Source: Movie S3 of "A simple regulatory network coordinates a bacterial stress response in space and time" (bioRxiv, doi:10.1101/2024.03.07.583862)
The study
The authors grow E. coli (AB1157 background, flhD deleted so cells do not swim out) in narrow microfluidic trenches ("mother machine"), supply hydrogen peroxide continuously, and follow fluorescent reporters for genes controlled by the transcription factor OxyR in single cells.

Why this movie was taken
It is the control with a constitutive promoter, Prna1, which is not part of the OxyR regulon. The caption says the signal is Prna1-CFP fluorescence, shown in greyscale; brighter means more reporter per cell area. One panel shows about 15 side-by-side trenches, each with a single file of cells. One end of each trench is closed (the "mother" cell sits there) and the other is open to flowing medium; the frames do not label which. 100 µM H2O2 starts at 0 min on the printed clock, which runs from -105 to 390 min, one frame every 3 min. Scale bar 10 µm.

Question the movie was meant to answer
Does fluorescence from a promoter outside the OxyR regulon change during H2O2 treatment, and if so when, and in which cells along the trench?

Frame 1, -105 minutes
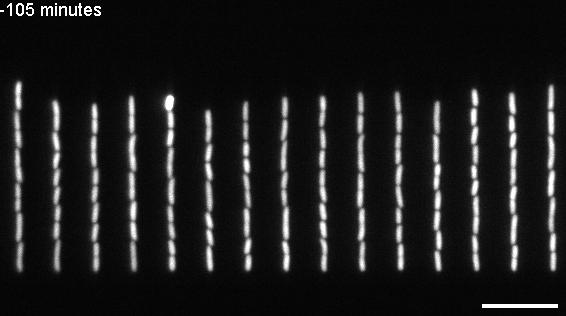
Each trench holds a lineage of *E. coli*: the mother grows and divides against the closed end, and her descendants push one another toward the open end, where flow removes them. Every cell expresses the reporter from Prna1, a constitutive promoter. If the reporter is stable, as CFP was in related mother-machine work (PMC10935545), its concentration reflects synthesis balanced against dilution by growth, so slower growth alone could brighten cells without any promoter regulation. H2O2 normally oxidises OxyR, which switches on scavenging enzymes such as catalase and the peroxidase Ahp. In that other work, cells near the opening take up and degrade peroxide, shielding those deeper inside (PMC10935545), so position could matter here. Prna1 tests whether general effects on expression or growth mimic an OxyR response.

At 105 min before treatment, the cells appear healthy and actively proliferating: short rods, roughly 2 to 4 µm long, fill each trench, and several are constricted at mid-cell. CFP is similar between lineages, but not quite even along the files: the first, second and fourth are dimmer toward the aligned end, while some in the middle of the field, such as the eighth, are dimmer toward the ragged end. No peroxide is present, so this unevenness is baseline. The lower ends line up while the upper ends are ragged, so the mothers probably sit at the bottom. One terminal cell at the ragged end is much wider and brighter; it may be an abnormal cell or one emerging from its trench, and it predates any peroxide.

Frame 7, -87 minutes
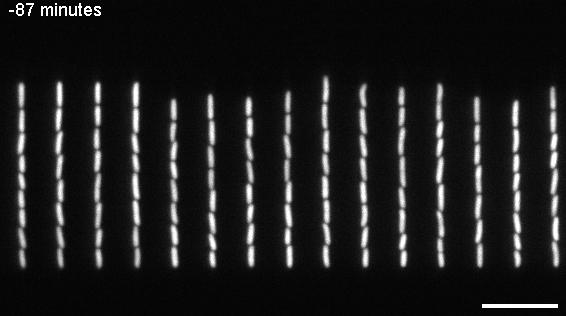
The lineages keep growing in a steady state, with births inside each trench balanced by losses at its mouth. Several mothers that were about 4 µm long are now about 2.5 µm, with a new neighbour beyond them, so they have probably divided within these 18 minutes; intact stretches of file double in about 42 minutes. Files lengthen over a few minutes and then shorten abruptly as terminal cells are carried off by flow, while the mothers' end stays level. This strengthens the reading that the ragged end is the open one.

The wide, bright terminal cell persisted until -102 minutes and was gone by -99, and its lineage carries on normally. It was therefore at the exit and was probably swept away. A cell tilting out of the trench could look brighter simply because more of its depth is in view, so it need not have made more CFP.

Prna1-CFP shows no sustained change, consistent with synthesis still matching dilution by growth. The same modest unevenness persists: mothers in the first, second and fourth files are dimmer than their descendants near the mouth, whereas the eighth and neighbouring files are brighter at the mother's end. A pattern that changes smoothly from file to file and stays put while cells move through it points to uneven focus or illumination more than to expression. Differences between neighbouring cells fit ordinary noise.

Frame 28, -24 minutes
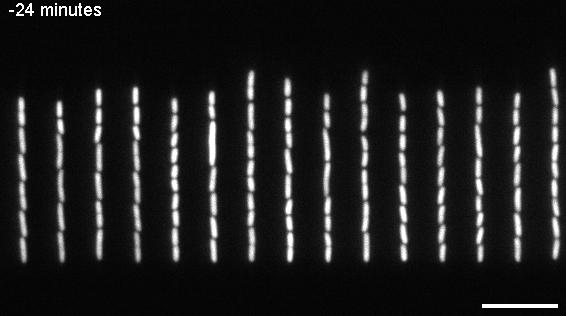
The lineages keep up their growth, division and washout without peroxide, but one cell has left the normal division cycle. In the sixth file, a rod near mid-trench lengthens from roughly 4.5 µm at -57 minutes to just over 6 µm now, with no visible constriction, while siblings nearer the closed end multiply and push it outward.

It also becomes brighter than its neighbours. It elongates with a doubling time near 70 minutes, against about 40 for the population, so weaker dilution should let stable CFP accumulate. Extra synthesis or a wider cell could add to this. Spontaneous DNA damage could explain the missed division: the SOS response makes SulA, which blocks FtsZ ring assembly. A chance division failure is equally possible, and this movie reports neither.

Elsewhere, Prna1-CFP fluctuates around the uneven pattern already present at the start, without a sustained rise. Brief dimming of all cells together recurs whenever the stage has shifted and is a focus effect. Isolated bright, long cells therefore belong to the untreated baseline; a peroxide effect would have to exceed such sporadic events.

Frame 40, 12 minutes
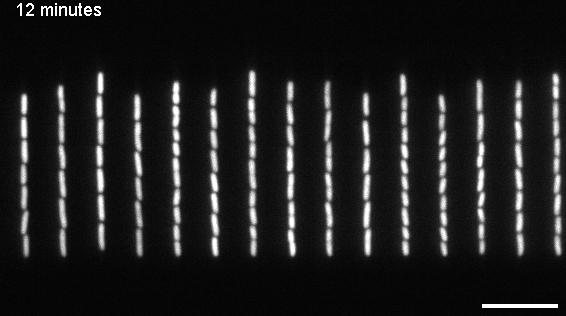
The lineages meet peroxide with a brief stumble rather than an arrest. Growth slows by about a fifth between roughly -6 and 0 minutes, by nearly a third in the half nearer the mouth, and by 6 to 12 minutes intact stretches again double in about 40 minutes. This starts slightly before the printed zero, so peroxide probably arrives a few minutes early: in the paper's movie of PhemH-CFP, an OxyR-controlled reporter, which shows these same cells, signal begins to rise at about -3 to 0. In other mother-machine work, the same dose also slowed elongation at once, more strongly, before recovery (PMC9827559).

Constitutive Prna1-CFP shows no general rise and no comparable gradient. By 12 minutes PhemH has risen about fivefold toward the mouth and about twofold toward the closed end, whereas the mouth cells' Prna1 signal rises only a few per cent. A strong mouth-first response would therefore already be visible.

The bright filament in the sixth file keeps elongating slowly to about 6.5 µm at -18 minutes, then contracts by roughly a tenth within about 3 minutes and never grows again. It is pushed to the mouth and is gone by 3 minutes, probably washed out. Abrupt shrinkage with growth arrest suggests lost turgor and perhaps death; retained CFP argues against open lysis. It happened before peroxide.

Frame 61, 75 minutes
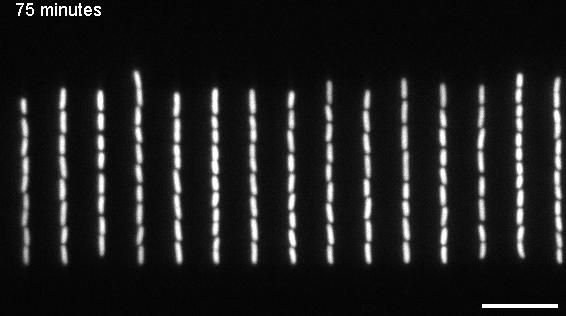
The lineages keep growing and dividing through more than an hour of peroxide. The fourth file lengthens from about 21 to 25 µm between 12 and 21 minutes, and the third from about 19 to 24 µm between 33 and 45 minutes. Both imply a doubling time near 40 minutes, the same as before treatment. No file visibly stalls, so the populations as a whole are tolerating the dose, probably helped by scavenging enzymes, though brief slowing of individual mouth cells could be missed.

Prna1-CFP still shows no mouth-first rise beyond a few per cent. In these same cells, the paper's movie of OxyR-controlled PhemH shows a pulse that peaks near 15 minutes and has mostly subsided by 75, remaining above its starting level and highest at the mouth. Prna1 follows neither the pulse nor the plateau.

In the sixth file, a dim mid-trench cell at 12 to 21 minutes probably gives rise to the dim cells near the mouth at 33 minutes. Daughters inherit CFP, so growth can carry random expression differences outward and mimic a transient gradient. The fourth and sixth files are a few per cent brighter by 75 minutes than at 12, which is within the drift of individual files and not a convincing response.

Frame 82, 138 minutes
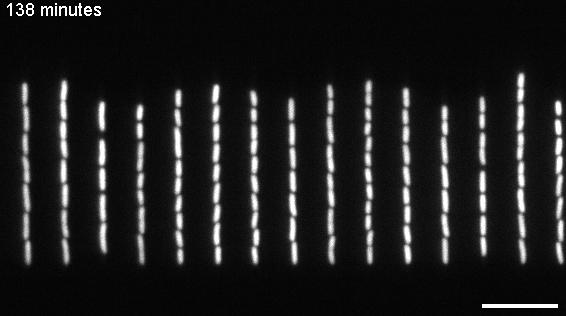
The lineages keep growing and dividing under peroxide, with no cohort-wide arrest or filamentation. The thirteenth file lengthens from about 18 to 21 µm between 129 and 138 minutes, a doubling time near 40 minutes. In the twelfth, a mid-file rod reaches nearly 6 µm by 117 minutes and is probably the source of the two mouth-end cells at 129 minutes, so great length here meant a late division, not a lasting block.

At this growth rate, roughly three doublings have diluted CFP made before treatment about tenfold. Brightness now therefore reports synthesis during exposure, so the negative covers sustained as well as early responses: Prna1 output still roughly matches growth dilution. The fourth file has not brightened further since 75 minutes, so its slight rise was not the start of a response.

No mouth-first rise appears. Mouth cells in the ninth and eleventh files are dimmer than deeper relatives, but those files already had this tilt before treatment, and it has stayed in place while several generations moved through it. It therefore reflects position in the field, probably focus or illumination, and not peroxide. The thirteenth file's dimmer mouth cells are a briefer, ordinary fluctuation.

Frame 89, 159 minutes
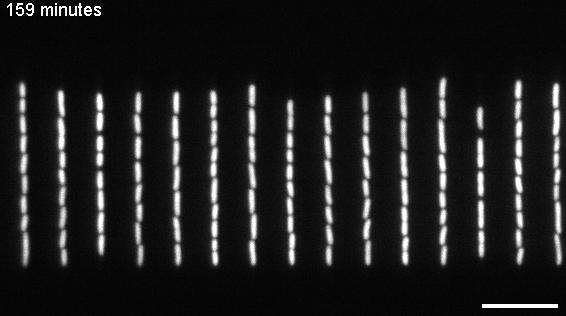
The lineages keep up rapid growth and washout under peroxide, and Prna1-CFP still shows no shared rise or fall. In the third file, the long mouth cell is lost between 144 and 147 minutes. The remaining cells then divide and lengthen as a file from about 17.5 to 21 µm by 159 minutes, giving a doubling time near 40 to 45 minutes, close to the earlier estimates, so dilution has not obviously changed.

The fourth file shows why an uneven file is not a positional response. Its two mouth cells are brighter than their deeper relatives at 138 minutes, as a mouth-first response might look, and both are gone by 153. The cells that replace them are slightly less bright than those lost, so part of the contrast belonged to particular cells. But they remain brighter than the mother, who has been the dimmest of her file since before treatment. The second file has the same long-standing tilt, whereas the tenth and eleventh are tilted the opposite way, dimmer at the mouth. Peroxide enters every trench from the same side, so opposite patterns that also predate it cannot be a common effect of exposure on Prna1; uneven focus or illumination across the field is more likely.

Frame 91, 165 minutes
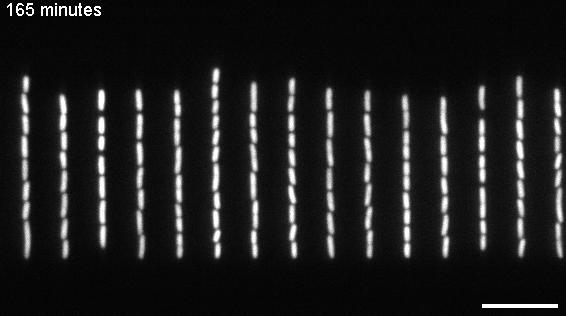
The lineages still turn biomass over quickly 165 minutes into peroxide. Measured from their mothers, the sixth and eighth files lengthen by about 9% in six minutes, a doubling time just under 50 minutes or less if any washout was missed. This is slightly slower than earlier estimates but within measurement error, so growth dilution has probably not changed enough to concentrate CFP. Division continues too: deepening mid-cell constrictions in the thirteenth file are resolving rods into short, probable daughter pairs.

The twelfth file loses its two outer cells by 162 minutes, and the eleventh and fourteenth lose mouth cells by 165. In the eleventh, the dim cell behind takes over the mouth and stays dim; in the fourteenth, the new mouth cell was already no brighter than its neighbours. Prna1 output thus does not visibly rise on arrival at the opening, although six minutes is short for CFP synthesis and maturation. The eleventh file's dim mouth is long-standing, present in this trench before treatment, so it says nothing about peroxide.

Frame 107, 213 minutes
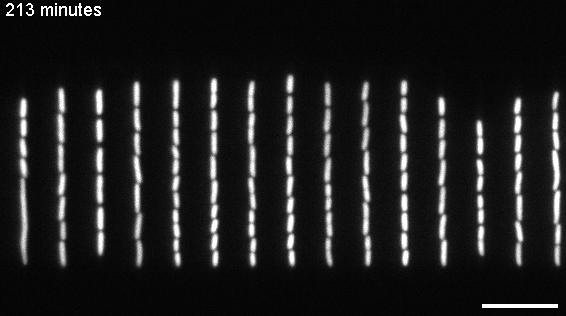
The mother in the first file has left the division cycle without slowing growth. She lengthens steadily from about 5 µm at 165 minutes to roughly 11 µm now, with no resolved constriction, implying a doubling time near 40 minutes, close to that of normally dividing cells. Cell-wall and protein synthesis must therefore continue while septation fails. SOS-induced SulA blocking FtsZ is one candidate, but a chance septation failure is also possible. Peroxide need not be the cause: she sits at the closed end, is the only clear filament among about 15 lineages, and one appeared before treatment.

Her Prna1-CFP rises only by about 5% and stays below that of her siblings, unlike the earlier filament that grew slowly and was brighter. This supports lost dilution, rather than filamentation itself, as what concentrates CFP.

Elsewhere, division and washout continue, with no shared Prna1 change or mouth-first rise. The ninth, tenth and eleventh files are dimmer near the mouth, as they were before treatment, so these differences mark their place in the field and not a response.

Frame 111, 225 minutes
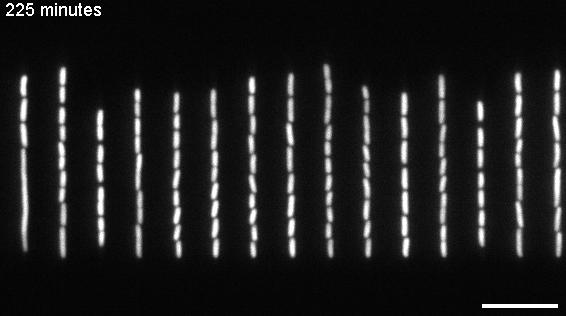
The filamentous mother in the first file keeps growing while still failing to divide. She lengthens from about 11 to 13.7 µm with no resolved constriction, a doubling time near 40 to 45 minutes, so her metabolism and wall synthesis are still intact after nearly four hours of peroxide. Her growth helps push her siblings outward, and the mouth cell is lost between 219 and 222 minutes. Her Prna1-CFP edges up but remains slightly dimmer than theirs, as expected if synthesis and dilution continue without septation.

Elsewhere growth and division are normal. The thirteenth file lengthens from about 17.5 to 20.5 µm over nine minutes, doubling in about 40 minutes, then shortens as its mouth cell is lost. Rods in the second file resolve into short daughters.

Prna1 still shows no common positional response: the second and fourth files are dimmer toward the closed end, while the ninth, tenth and twelfth are dimmer toward the mouth. The same files leaned the same way before treatment, which inherited expression noise would not sustain through so many generations; a fixed optical tilt of the field would.

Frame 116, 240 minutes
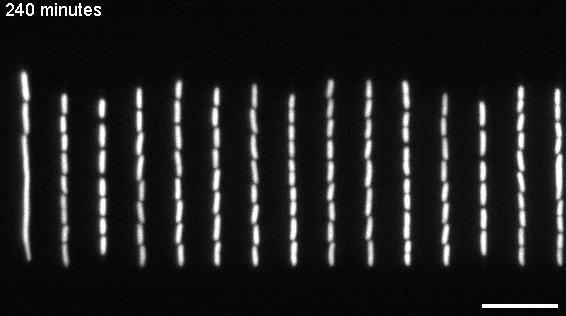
The fifteenth file now offers an internal comparison between slow growth and normal growth. A mid-trench rod lengthens only from about 5 to 6 µm in 15 minutes, a doubling time near 60 minutes, with no visible constriction. The two cells between it and the closed end grow by about a third and form four short cells, doubling in about 40 minutes. The slow rod is also wider and brighter, partly because reduced dilution lets stable CFP accumulate and because greater width puts more CFP in the light path. It is not merely a slow grower: in the paper's movie of OxyR-controlled PhemH in these same cells, this rod's signal about doubles by 237 minutes while its neighbours' does not, too much for slower dilution alone. It has probably mounted its own OxyR response, although it lies well inside the trench. Slow, bright cells also arose without peroxide, so what slowed it is unknown.

The first file's mother remains undivided but reaches nearly 17 µm, doubling in about 50 minutes, slightly slower than before. Her CFP has crept up by about a tenth since 213 minutes, to about the level of her siblings.

Across the other lineages, division and washout continue, and Prna1 shows no shared rise. The twelfth file stays dim at its mouth even after its end cell is lost by 240 minutes.

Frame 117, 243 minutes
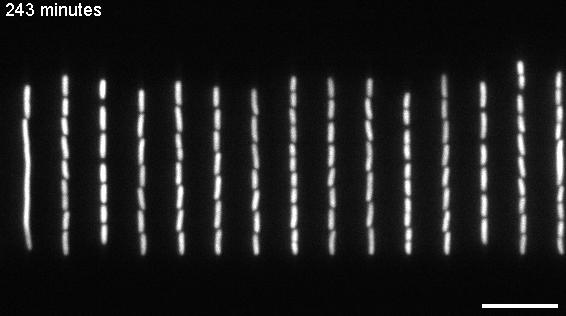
The lineages keep growing and losing cells at the mouth: about eight files, including the first, fourth, seventh and eleventh, lose mouth cells in these three minutes. This is at the high end of ordinary turnover, since about five files lose cells in a typical interval and eight or nine did so at times before treatment as well. The shift shared by all trenches is stage movement, so lengths are taken from the mothers' ends. The losers had mostly reached 23.5 µm or more, while the files that keep their cells lengthen by roughly 4 to 7%, as rapid growth predicts. Protrusion into the flow explains the losses better than peroxide killing, since no cell visibly loses its CFP in place.

The first file's mother reaches about 17 µm, still undivided. The slow rod in the fifteenth stays near 6 µm and bright, while neighbouring cells remain short.

Prna1 shows no mouth-first rise: the twelfth file keeps its dim mouth cells, and newly exposed mouth cells do not brighten. Slight dimming across many cells accompanies this stage shift as it has earlier ones, including before treatment, so it is a focus change and not lower synthesis.

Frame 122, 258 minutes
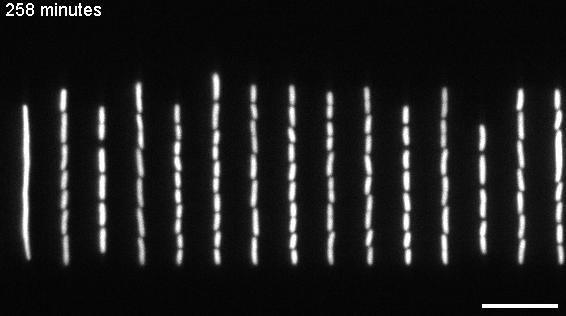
The filamentous mother in the first file is still growing without dividing, but her growth no longer keeps pace with her size. She lengthens from about 17.5 to 20.5 µm in 15 minutes, a doubling time near 65 minutes, against roughly 40 to 50 minutes in intact stretches of the fourth, sixth and eleventh files. In absolute terms she still adds about 0.2 µm per minute, as she did between 225 and 240 minutes, so the relative slowing is gradual. Her last visible sibling is lost between 252 and 255 minutes, leaving her alone. She now looks brighter than many neighbours, so weaker dilution may be concentrating her CFP. No septum is visible. CFP should diffuse along one shared cytoplasm within about a minute, so her even brightness cannot reveal local synthesis.

The fifteenth file's bright rod reaches nearly 7 µm, still undivided, while the fifth file holds a run of short, recently divided cells. The dimming at 243 minutes reverses by 246, supporting a focus change. Prna1 shows no mouth-first rise: the twelfth stays dim at its mouth, the second and fourth deeper inside, each as before treatment.

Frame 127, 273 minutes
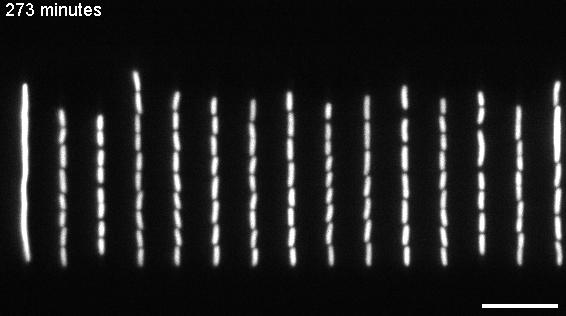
The first file's mother keeps enlarging without dividing, and her growth is close to linear. She lengthens from about 20.5 to 23.6 µm with no visible septum, a doubling time near 75 minutes, still adding roughly 0.2 µm per minute as she has since about 213 minutes. A growth capacity that fails to increase with volume is one guess; in *E. coli* unable to replicate DNA, genome dilution is known to limit growth (PMC11666246), but DNA is not visible here. Prna1-CFP is high along her whole length, and the display clips its brightest part, so any further rise is underestimated. In the paper's movie of OxyR-controlled PhemH, this same cell nearly doubles its signal in these 15 minutes, so she now seems to be responding to peroxide, with her outer pole at the mouth since her last sibling left.

The fifteenth file's bright rod slows further, from about 6.9 to 7.5 µm (doubling over 100 minutes), while the stretch behind it doubles in about 45 minutes and pushes it toward the mouth.

Elsewhere growth is normal: the thirteenth file lengthens from about 17 to 21.5 µm, and long rods in the fourth divide. The fourth is still brighter toward the mouth, but the tenth and twelfth are dimmer there, so Prna1 shows no shared positional response.

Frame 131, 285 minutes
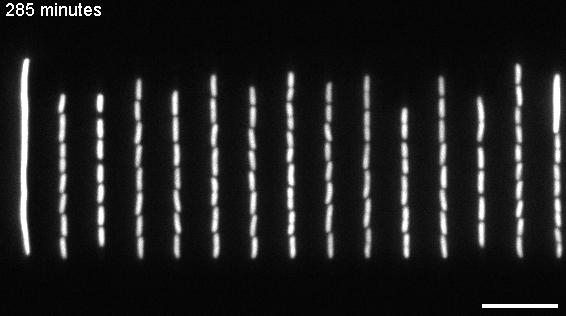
Two long mouth cells show that neither length nor position alone sets Prna1-CFP brightness. In the fifteenth file, the cell beyond the bright rod is lost by 276 minutes, leaving the rod facing the medium. This could pass for a mouth-first response, but it was already bright deep inside at 240 minutes. It lengthens only from about 7.5 to 8 µm, slowing to a doubling time near two hours, while the cells behind it divide repeatedly and double as a stretch in about 45 minutes. The thirteenth file's curved rod also reaches the mouth by 276 minutes, but grows to about 6.2 µm (doubling in roughly 50 to 60 minutes), pinches at mid-cell and is not comparably bright. Slow growth therefore remains the likely main cause of the rod's Prna1 signal. Oxidative stress may accompany it, since the same rod's OxyR-controlled PhemH signal, in another movie of the paper, far exceeds its neighbours'.

The first file's mother reaches nearly 26 µm, still undivided, again adding about 0.2 µm per minute, which supports near-linear elongation.

Elsewhere growth is normal: the fourteenth file doubles in about 42 minutes. The ninth, tenth and twelfth remain dimmer toward the mouth, so Prna1 shows no shared positional induction.

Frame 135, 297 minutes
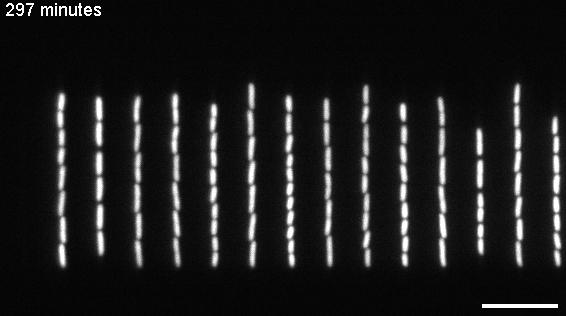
The first file's filamentous mother, too long for her trench, is now lost intact. Her outer end bends at the mouth by 291 minutes and her closed-end pole moves about 2.5 µm outward within three minutes, far more than growth explains. Drag on her protruding end probably pulls her free. She is about 27 µm long, still undivided and brightly CFP-filled at 294 minutes, then absent by 297, which argues against lysis in place. No descendants remain, so the lineage ends there.

The fifteenth file's slow, bright rod barely lengthens before disappearing between 291 and 294 minutes. The shorter cells behind it, doubling in about 45 to 50 minutes, reach the mouth without becoming bright, so the signal belonged to that cell rather than the position, although a few minutes' exposure is a limited test. Losing these two cells lowers the population's peak brightness by washout, not by Prna1 repression.

The third file doubles in about 40 minutes after a mouth loss, and Prna1 shows no shared response.

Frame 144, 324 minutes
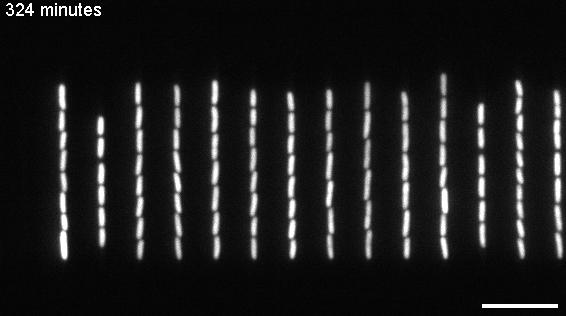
The twelfth file (original numbering; the first trench stays empty) shows one cell stopping while its close relatives grow. One rod next to the mother is bright by 297 minutes and barely lengthens, from about 3.3 to 3.6 µm through 324, while the mother's end grows from about 4.2 to 5.8 µm between 303 and 324 and forms two cells, doubling in about 45 minutes and pushing the rod outward. If synthesis had continued at the usual rate, arrest alone would add roughly 35% to CFP concentration in 21 minutes. Prna1 shows no such increase, although the clipped display could hide some of it, and in the paper's movie of PhemH the same rod dims while its relatives do not. Its synthesis has therefore probably stopped too, and its brightness is retained protein in a slightly wide cell. Why it stopped is unclear, but it lies deep inside, not at the mouth.

The second file's mother also brightens, widening as she elongates slowly, apparently without dividing.

Brightness alone does not diagnose arrest: the fairly bright third file rebounds after mouth losses from about 15.5 to 21 µm between 303 and 321 minutes, doubling in about 40 minutes. The fifth, tenth, eleventh and twelfth files are dimmer toward the mouth, so Prna1 still shows no mouth-first induction.

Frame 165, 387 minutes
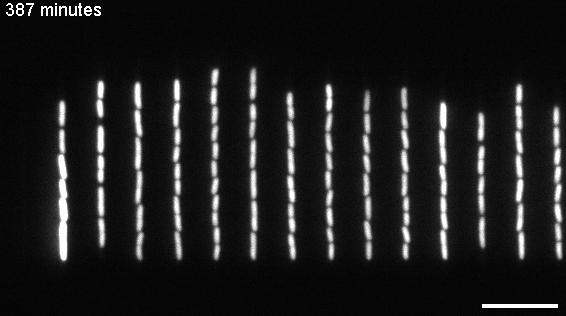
Prna1-CFP accumulates in a few slow-growing relatives rather than across the peroxide-treated population. The second file's mother brightens strongly while lengthening only from about 3.7 to 5.3 µm in 63 minutes, with no division seen, a doubling time near two hours. Her immediate neighbour is also bright and grows slowly, from about 2.2 to 3 µm. The next cell divides, yet its daughters remain brighter than cells nearer the mouth. This cluster at the closed end is opposite to a mouth-first response, and it reverses the file's earlier tilt, so it is a real change in these cells. Reduced dilution probably contributes; greater width may exaggerate the signal, and altered synthesis cannot be excluded.

The twelfth file's arrested rod stays near 3.7 µm and is carried to the mouth. The cells behind it expand about 2.9-fold, doubling in about 41 minutes. Its brightness therefore arrived with it rather than being induced by exposure. In the same rod the paper's PhemH movie shows a continuing decline, with no rise on reaching the mouth, as expected of a cell that no longer makes protein.

The tenth and eleventh remain dimmer toward the mouth, as before treatment, so Prna1 shows no common induction after nearly 6.5 hours of treatment.

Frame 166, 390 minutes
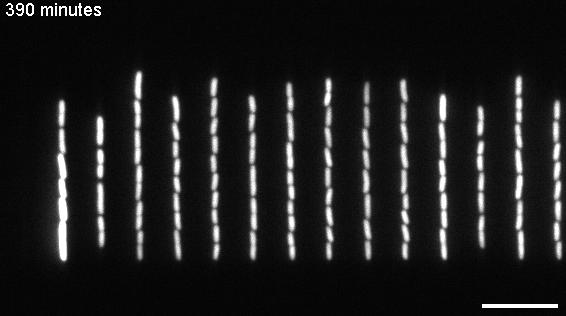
The lineages end the movie still turning over quickly: in most trenches that keep their cells, the files lengthen by about 4 to 6% in three minutes, consistent with the doubling time near 40 to 45 minutes seen before treatment. The third, fifth, sixth and seventh files lose mouth cells, and the relatives newly facing the medium show no obvious brightening.

The second file is the exception. Its bright closed-end cells barely lengthen, but its two ordinary-looking outer cells do not visibly grow either, and none was lost. If this slowing is real, it is too recent to have concentrated their CFP. The twelfth file's bright rod stays near 3.7 µm while relatives push it outward.

After roughly nine doublings, CFP made before treatment is diluted several hundred-fold, so synthesis during exposure has kept pace with growth. Prna1 therefore shows no common or mouth-first response; sporadic bright cells are probably mostly slow growers. Peroxide itself is not seen here, but OxyR-controlled PhemH, filmed in these same cells, responded strongly from the mouth inward and stays highest near the mouth, so the flat Prna1 signal is not for want of exposure.

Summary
Each trench holds an *E. coli* lineage: growth near the closed end pushes cells toward the mouth, where flow removes them. Prna1 drives a constitutive reporter; if it is stable, its concentration reflects synthesis balanced against growth dilution.

Before 0 minutes, files doubled in about 41 minutes and lost mouth cells steadily. One sporadic bright filament grew slowly, then shrank abruptly and stopped before treatment. Peroxide slowed growth by about a fifth from roughly -6 to 0 minutes, more toward the mouth, so it probably arrived slightly before the printed zero. Growth recovered within minutes and doubling stayed at 40 to 45 minutes through 390. The population therefore tolerated this dose, probably helped by scavenging enzymes not visible here.

Exceptions were individual. The first file's mother filamented from about 165 minutes, brightened gradually as her relative growth slowed, and was lost intact by 297. Slow, bright rods appeared in the fifteenth file by 225 to 240 minutes and the twelfth by 297, and the second file's mother and nearest relatives became slow and bright from about 285 onward.

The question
Prna1 shows no common response to H2O2, early or late, and no mouth-first rise beyond a few per cent: at the mouth its mean stays about 3 to 5% above the pre-treatment level, at the closed end it is essentially flat until a similar small late drift. This is a strong negative. The paper's PhemH-CFP panel (Movie S1, bottom) shows the same cells frame for frame, and there mouth cells rise about eightfold by 12 to 21 minutes while mothers barely change.

Files do look uneven, dimmer inside in the first, second and fourth and dimmer at the mouth in the eighth to twelfth, but most of this predates treatment and stays put as cells move through it, probably from focus or illumination. Sporadic changes are confined to single cells or close relatives, mostly slow growers. The brightest parts of cells are clipped by the display, so rises in already bright cells are underestimated and small effects remain uncertain. Both captions say CFP although the signals differ in the same cells; earlier related strains carried PRNAI-mKate2 as a cell marker (PMC10935545), so this may be that channel.

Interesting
1. The first file's mother grew about fivefold without visible division, first roughly exponentially, then by about 0.2 µm per minute from around 213 minutes. DNA content might have limited her, as genome dilution does in replication-blocked cells (PMC11666246). Her PhemH rose strongly after her last sibling left at 255, as did the fifteenth file's rod's while still deep inside, so both probably felt oxidative stress. The filamentation is clear, the cause a guess. A nucleoid marker, FtsZ and an SOS reporter would test it.

2. The second file's closed-end relatives became slow and bright together. An inherited defect, perhaps damage retained at old poles, or a local trench effect could explain this. I am confident of the cluster, unsure of the cause. Aggregate markers, pole tracking and untreated controls would help separate these.

3. The twelfth file's rod stayed near 3.3 to 3.8 µm while relatives behind it doubled in about 41 minutes. Its Prna1 signal hardly changed, while its PhemH signal halved and did not respond at the mouth, so it has probably stopped making protein, and photobleaching may explain the fall. Retained reporter argues against open lysis. Whether it is dormant or dead is unknown; membrane-potential or permeability dyes and a photoconvertible reporter would tell.

